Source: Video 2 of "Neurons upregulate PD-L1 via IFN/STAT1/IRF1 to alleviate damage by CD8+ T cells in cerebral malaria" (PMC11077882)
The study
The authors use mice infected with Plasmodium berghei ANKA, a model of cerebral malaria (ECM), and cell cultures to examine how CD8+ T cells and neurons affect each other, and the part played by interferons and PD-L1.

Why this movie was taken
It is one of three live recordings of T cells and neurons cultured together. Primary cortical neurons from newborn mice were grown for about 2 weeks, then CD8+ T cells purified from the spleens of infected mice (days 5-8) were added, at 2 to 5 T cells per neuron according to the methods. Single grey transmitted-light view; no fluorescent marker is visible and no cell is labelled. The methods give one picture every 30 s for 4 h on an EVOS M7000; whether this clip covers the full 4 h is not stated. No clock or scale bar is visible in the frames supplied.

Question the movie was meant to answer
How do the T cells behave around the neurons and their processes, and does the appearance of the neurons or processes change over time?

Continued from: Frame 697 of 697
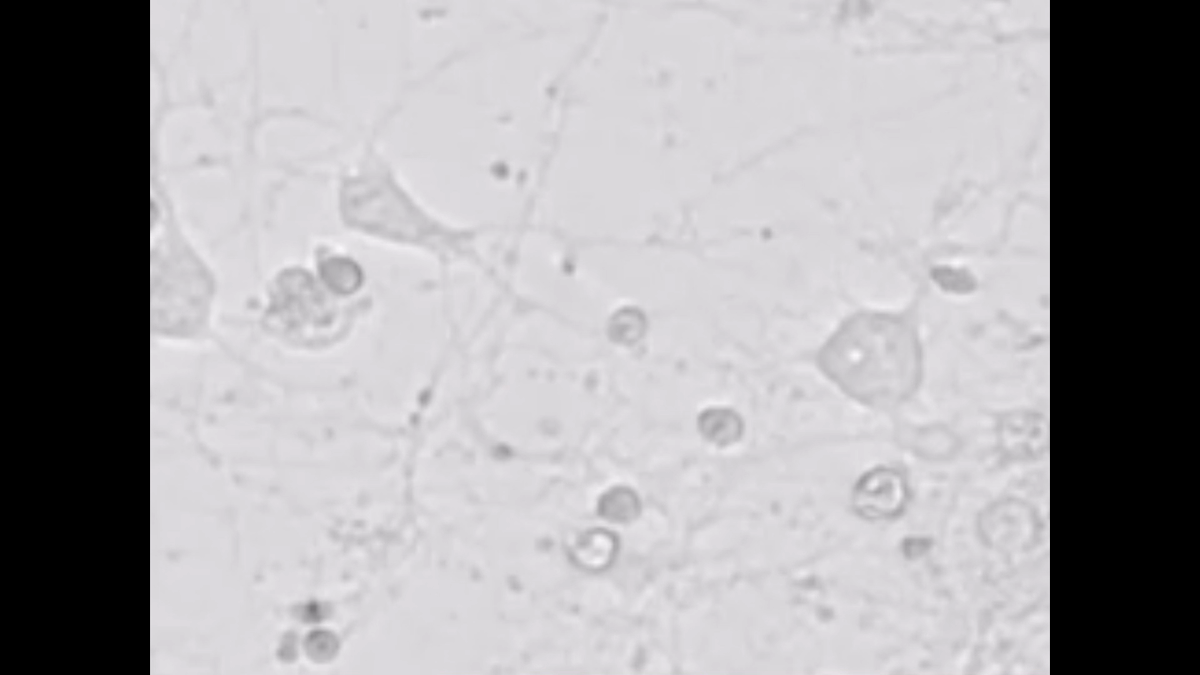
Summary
CD8+ T cells scan surfaces for peptide on MHC I, and recognition can arrest them and trigger killing or interferon-γ release. Neurons maintain their shape through cytoskeletal tension and adhesion, so injury and ordinary remodelling can look alike. Times are frame numbers: each picture is held for about eight frames, so the clip carries roughly 87 pictures and its real duration is unknown.

Most T cells stayed rounded and held position, while a few cells left or crossed the field (frames 1-177, 401-460), some probably drifting. The arrow-marked one moved about two and a half diameters, past the tip of the right-hand neuron's process, to the upper-left neuron's long process by about 220, then jogged near its end. Another stayed attached to the lumpy cluster throughout.

The lower-left neuron moved its cell body away from that cluster, fastest at 397-421, and settled by about 460. The upper-left neuron's long process forked and redirected (459-501) and lost its straight limb (589-597), while the body slimmed into a spindle and returned to a teardrop. A nearby neurite became beaded (about 180-400). The right-hand neuron rounded and re-sharpened late (597-697). All three ended with intact bodies. Mechanical tension could explain the shape changes; a T cell role is unproven.

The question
The movie answers this partly. It clearly shows T cells lingering near neurons and processes, with a minority moving, but apparent contact could be overlap. Lingering agrees with other co-cultures, where most CD8+ T cells became stationary on meeting cell bodies or neurites and some crawled along dendrites [PMC9960285].

Neurons and processes do change: one cell body relocates, one process loses a limb, and dark swellings appear on a neurite, travel along it and stop. In other work, axonal beading followed antigen-dependent CD8+ T cell contact, and is also a general stress response [PMC3219726]. Here no T cell touches the beaded stretch. No neuron visibly lyses; in the companion recording of neuronal death, a neuron joined by a T cell shrinks and condenses, which none of these three does. Sublethal injury cannot be excluded. The frames do not show that T cells cause the changes: all three recordings contain T cells, and there are no neuron-only controls, viability markers or antigen-specific comparisons.

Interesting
The lower-left neuron's body translocates by nearly a body length relative to stable neighbours, half of it between 397 and 421. This could mean contractile pulling along its process or weakened adhesion. I am confident of the movement, but not of its cause or the cell's identity. Neuron-specific labelling, myosin inhibition and cultures without T cells would test this.

One T cell stays on the lumpy cluster throughout, even as the neighbouring neuron leaves. It may be binding a dying cell through adhesion molecules or exposed phospholipid, or be arrested after recognition. The persistent association is clear; its mechanism is unknown. Annexin V, a death dye, T cell calcium imaging and adhesion blockade could separate these possibilities.

The swellings on the beaded neurite move before they settle: one travels from about frame 180, a second joins it near 400, and both then stay put to 697. Stalled bulk transport or stress-induced beading could do this. I am confident that they form and travel during the recording, less so of their nature. Mitochondrial and calcium imaging, MHC I blockade and neuron-only cultures would separate the two.

